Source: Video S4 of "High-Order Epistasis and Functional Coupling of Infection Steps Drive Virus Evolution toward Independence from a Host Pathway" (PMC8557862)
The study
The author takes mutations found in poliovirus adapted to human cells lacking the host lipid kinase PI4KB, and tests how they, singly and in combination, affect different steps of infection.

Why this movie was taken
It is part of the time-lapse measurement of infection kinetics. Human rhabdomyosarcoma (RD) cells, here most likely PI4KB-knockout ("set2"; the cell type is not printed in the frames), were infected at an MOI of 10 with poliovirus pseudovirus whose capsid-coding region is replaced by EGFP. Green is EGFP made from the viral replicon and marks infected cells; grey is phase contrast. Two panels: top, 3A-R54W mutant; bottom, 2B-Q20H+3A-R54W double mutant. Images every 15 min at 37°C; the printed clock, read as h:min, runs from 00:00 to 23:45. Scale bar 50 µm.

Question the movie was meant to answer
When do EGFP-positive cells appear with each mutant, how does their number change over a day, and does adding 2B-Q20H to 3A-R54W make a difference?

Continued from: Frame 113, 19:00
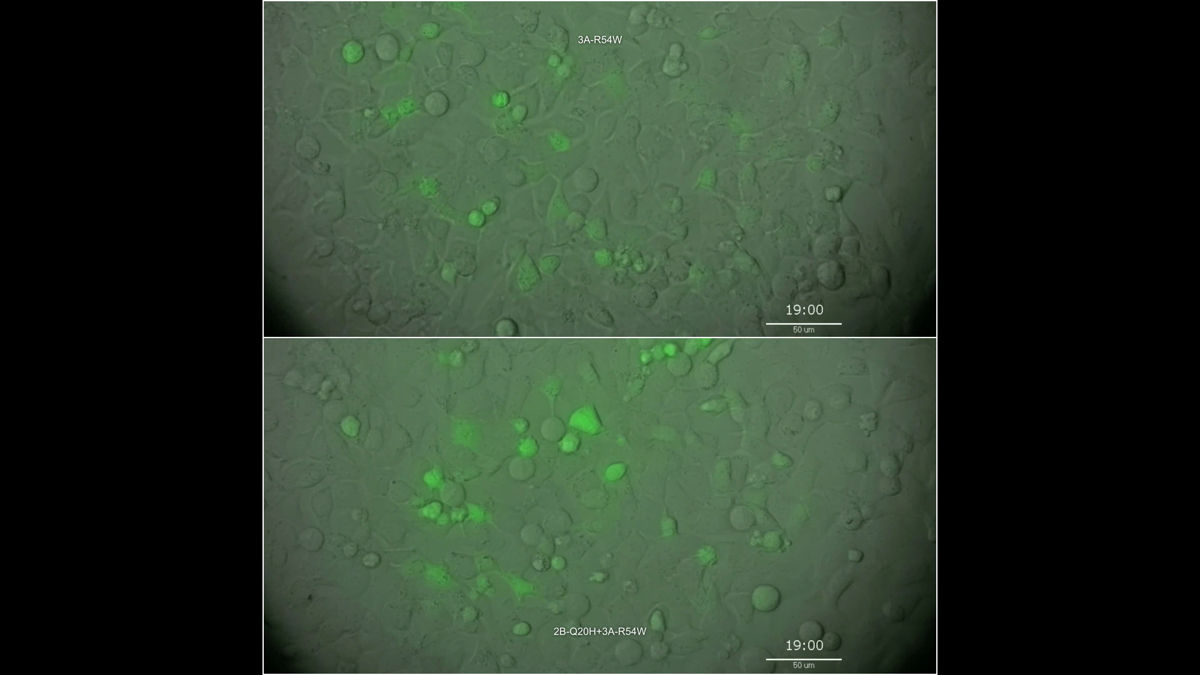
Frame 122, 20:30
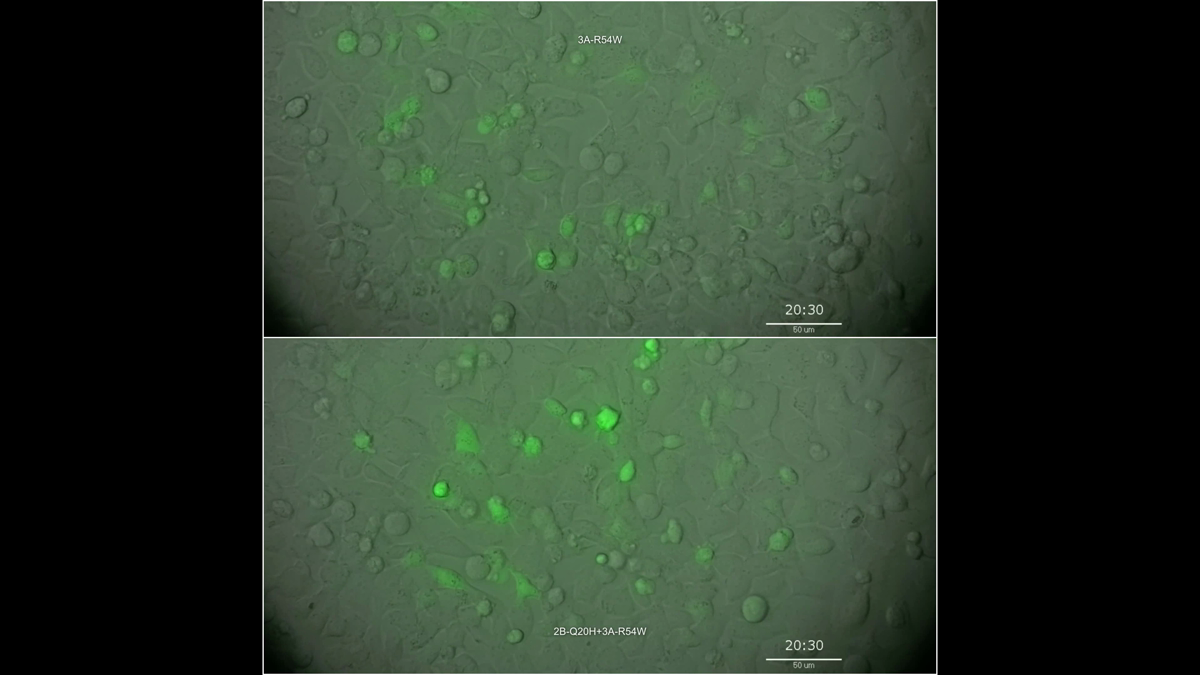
Infected cells are now moving through collapse, while a few genomes still become productive late. In the double mutant, the formerly broad EGFP-positive cell rounds smoothly by 19:30, then blebs by 20:00 and contracts into a bright, spiky body. Detachment therefore precedes blebbing here, probably as adhesions fail first and the actin cortex then contracts and tears from the membrane. Its neighbour breaks into blebs by 20:00 but is one compact bright body by 20:15, so it had retained EGFP and blebbing alone does not mean lysis. A nearby flat cell brightens yet stays spread.

A flat 3A-R54W cell rounds by 19:30 and condenses, while one of two bright neighbours fragments into pale blebs. Another cell there becomes clearly positive by 20:00 and is rounding by 20:30. Positive counts remain roughly stable under both mutants.

EGFP-negative cells still divide: pairs replace round cells by about 19:30 under the double mutant and 20:00 under 3A-R54W. The faintly positive large round double-mutant cell remains undivided, perhaps arrested by infection.

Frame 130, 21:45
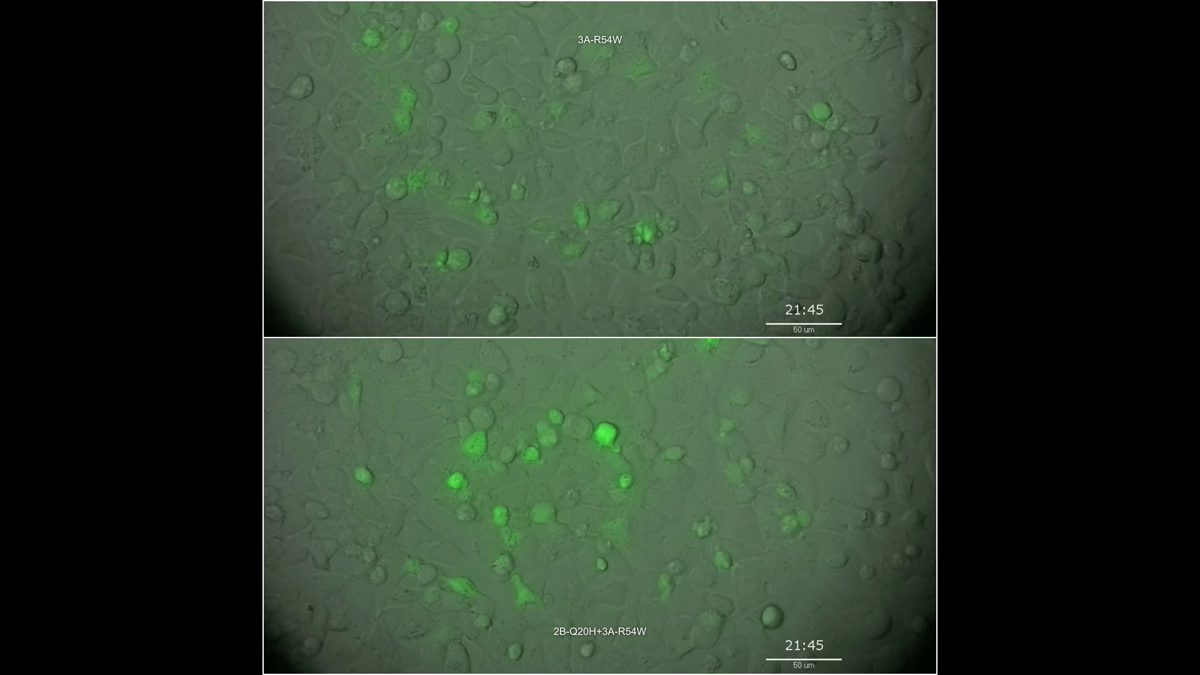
Infected cells continue to round and die under both mutants, but by different routes, while uninfected-looking neighbours still cycle. Under the double mutant, the flat EGFP-positive cell contracts gradually toward a compact body by 21:45. The earlier spiky cell rounds by 21:00, keeping its EGFP, so its spikes were probably retraction fibres as much as failing membrane. At the field's edge, a bright body pales abruptly after 21:30 while its outline remains, most likely through membrane rupture.

Under 3A-R54W, a bright round cell enlarges and pales by 21:15, loses its round outline by 21:30 and has vanished by 21:45, as expected of swelling and lysis. Another cell, already broken into blebs at 20:30, stays blebbed and bright throughout, apparently still holding cytoplasm.

The large round double-mutant cell has shrunk without dividing, supporting arrest followed by damage. Two adjoining EGFP-negative 3A-R54W cells, round since about 20:00, respread by 21:45, consistent with leaving mitosis.

Positive counts slip only slightly, to about twenty-six under 3A-R54W and the low thirties under the double mutant, which still holds about 1.8 times the summed EGFP. 3A-R54W has therefore not simply caught up, so the difference is in output as well as timing.

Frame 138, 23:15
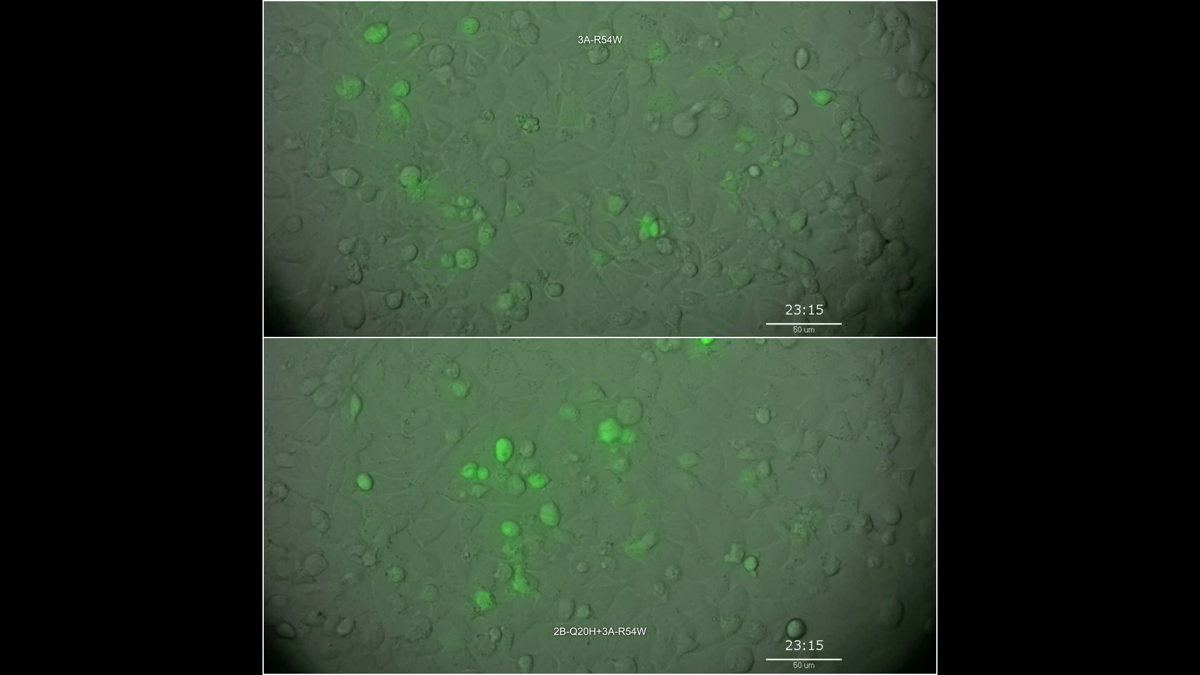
Loss is now overtaking recruitment among the double mutant's infected cells, whose visible EGFP-positive count falls from about thirty to the low twenties, while 3A-R54W stays near twenty-seven. This is probably because more of the double mutant's cells started early and are now failing. Even so, its remaining cells are brighter and together still hold about 1.5 times the EGFP, so counts at one late time misjudge total infection.

One bright double-mutant cell fades between 22:15 and 22:45, and a dim pair breaks into pale granular remains by 23:00; both suggest membrane failure. The brightest central cell instead pales slowly while enlarging, then bulges sideways by 23:15, consistent with swelling or leakage through a weakening cortex. Two spread positive cells contract over about an hour, yet a flat neighbour stays attached. A blebbed cell is smooth by 22:15, again showing that blebbing can precede lysis.

Under 3A-R54W, a large round cell that was dark at 22:45 is clearly EGFP-positive by 23:15, so replication still becomes productive very late. A dim cell becomes a weakly positive blebbed cluster by 23:00, while the bright blebbed cell persists.

Large negative cells are newly round in both panels, probably for mitosis.

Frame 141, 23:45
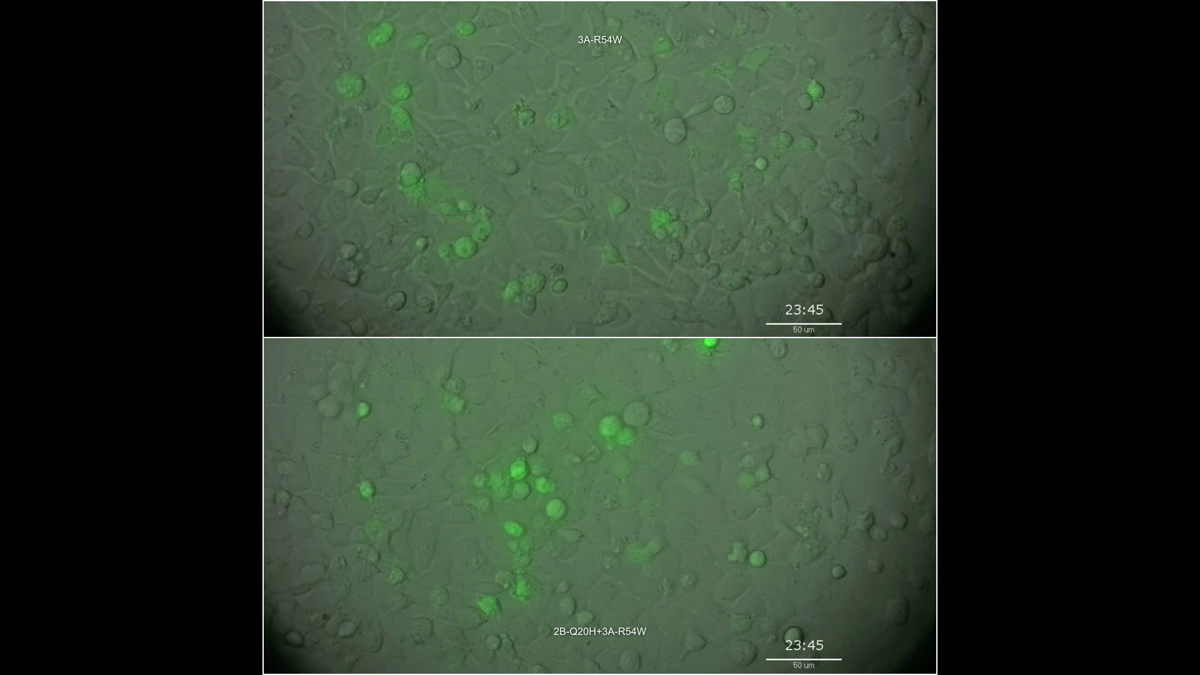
Double-mutant infected cells go on failing as the day ends, while some 3A-R54W cells are still raising their EGFP, so the two fields' summed EGFP comes within about a fifth. Under the double mutant, two adjoining bright cells dim by 23:30 and by 23:45 leave a pale granular body and a diffuse patch, best explained by membrane rupture. A spindle-shaped cell rounds into a small bright body, and an irregular spread one draws into a blebbed mass. The central cell's side bulge persists and holds EGFP, so it is probably a large bleb rather than leakage.

Under 3A-R54W, a bright angular cell rounds and turns granular, the long-blebbed bright cell pales, and at least one flat cell brightens. An EGFP-negative round cell shows a clear metaphase-like band, so uninfected-looking cells still cycle.

Overall, the first EGFP appears at about 07:00–08:00 under both mutants. 2B-Q20H brings onset and collapse forward and, from 14:00 to 22:00, gives about 1.5 to 2 times the summed EGFP from similar or modestly more cells. Most cells never light despite MOI 10, so establishing replication probably remains limiting. With one field each and no wild-type panel in this movie, the size of this difference stays provisional.

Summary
Poliovirus pseudovirus delivers one round of replicon RNA, which is translated and then amplified on remodelled host membranes; EGFP made in place of capsid proteins reports mostly amplified RNA. These cells lack PI4KB, so replication must manage without its PI4P supply, and no infectious progeny should form.

Both panels stayed dark for about seven hours while the host cells divided; in the paper's parallel recording of PI4KB-expressing RD cells, both mutants show EGFP by about 04:00. The first EGFP-positive cells appeared at about 07:00–08:00, reaching about three under 3A-R54W and seven under 2B-Q20H+3A-R54W by 09:00. Recruitment continued to about thirty per field by 17:00. From about 09:00–12:00, positive cells retracted, rounded, blebbed or lost EGFP, probably through viral damage to adhesion and membranes. Late-lighting cells then roughly replaced losses until about 22:00, after which the double mutant's visible count fell. Most cells never lit, and EGFP-negative cells kept dividing past 20:00, so establishing productive replication seems to be the limiting step.

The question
Yes, within this field, adding 2B-Q20H makes a difference. The first cells appear nearly together, at about 07:00–07:30 with the double mutant and 07:30–08:00 with 3A-R54W. The double mutant then leads: about seven cells against three at 09:00 and nine against four at 10:00, with nearly four times the summed EGFP. Counts converge (about 28 against 23 at 15:45, about 31 each at 17:00), then the double mutant is somewhat higher (about 37 against 29 at 19:00) before falling to about 23 against 28 at 23:45. Its summed EGFP stays about 1.5 to 2 times higher from 14:00 to 22:00 and reaches given levels one to two hours or more sooner. 2B-Q20H therefore advances onset and raises EGFP output more than it adds productive cells. In the parallel PI4KB-expressing cells the double mutant is not faster than 3A-R54W, so the benefit appears tied to PI4KB loss. One field each, approximate counts and cell loss leave its size provisional, and the movie cannot show the mechanism.

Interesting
First, most cells stay dark and onset spreads over more than twelve hours despite MOI 10. Delivered genome number, cell-cycle stage or residual lipid supply may decide which cells become productive. Many cells stay dark even when PI4KB is present, so its loss is not the only limit. Single-molecule FISH for viral RNA, combined with a live cell-cycle reporter, would separate failed entry from stalled replication.

Second, blebbing is not a reliable endpoint: some lobed cells become smooth and keep EGFP, while others fade within an hour or pale abruptly. Cortical contraction and membrane rupture may be separate steps. I am fairly confident of the shape changes, less so of the rupture. Imaging a membrane-impermeant DNA dye with and without caspase or myosin inhibitors would test this.

Third, some round cells light up, and one faintly positive double-mutant cell stays round for hours, then shrinks without dividing. Infection may block mitotic exit, but this is tentative because rounding is also cytopathic and one EGFP-negative cell stayed round for about four hours before flattening. Histone–fluorophore imaging with mock-infected controls would distinguish arrest from early rounding.

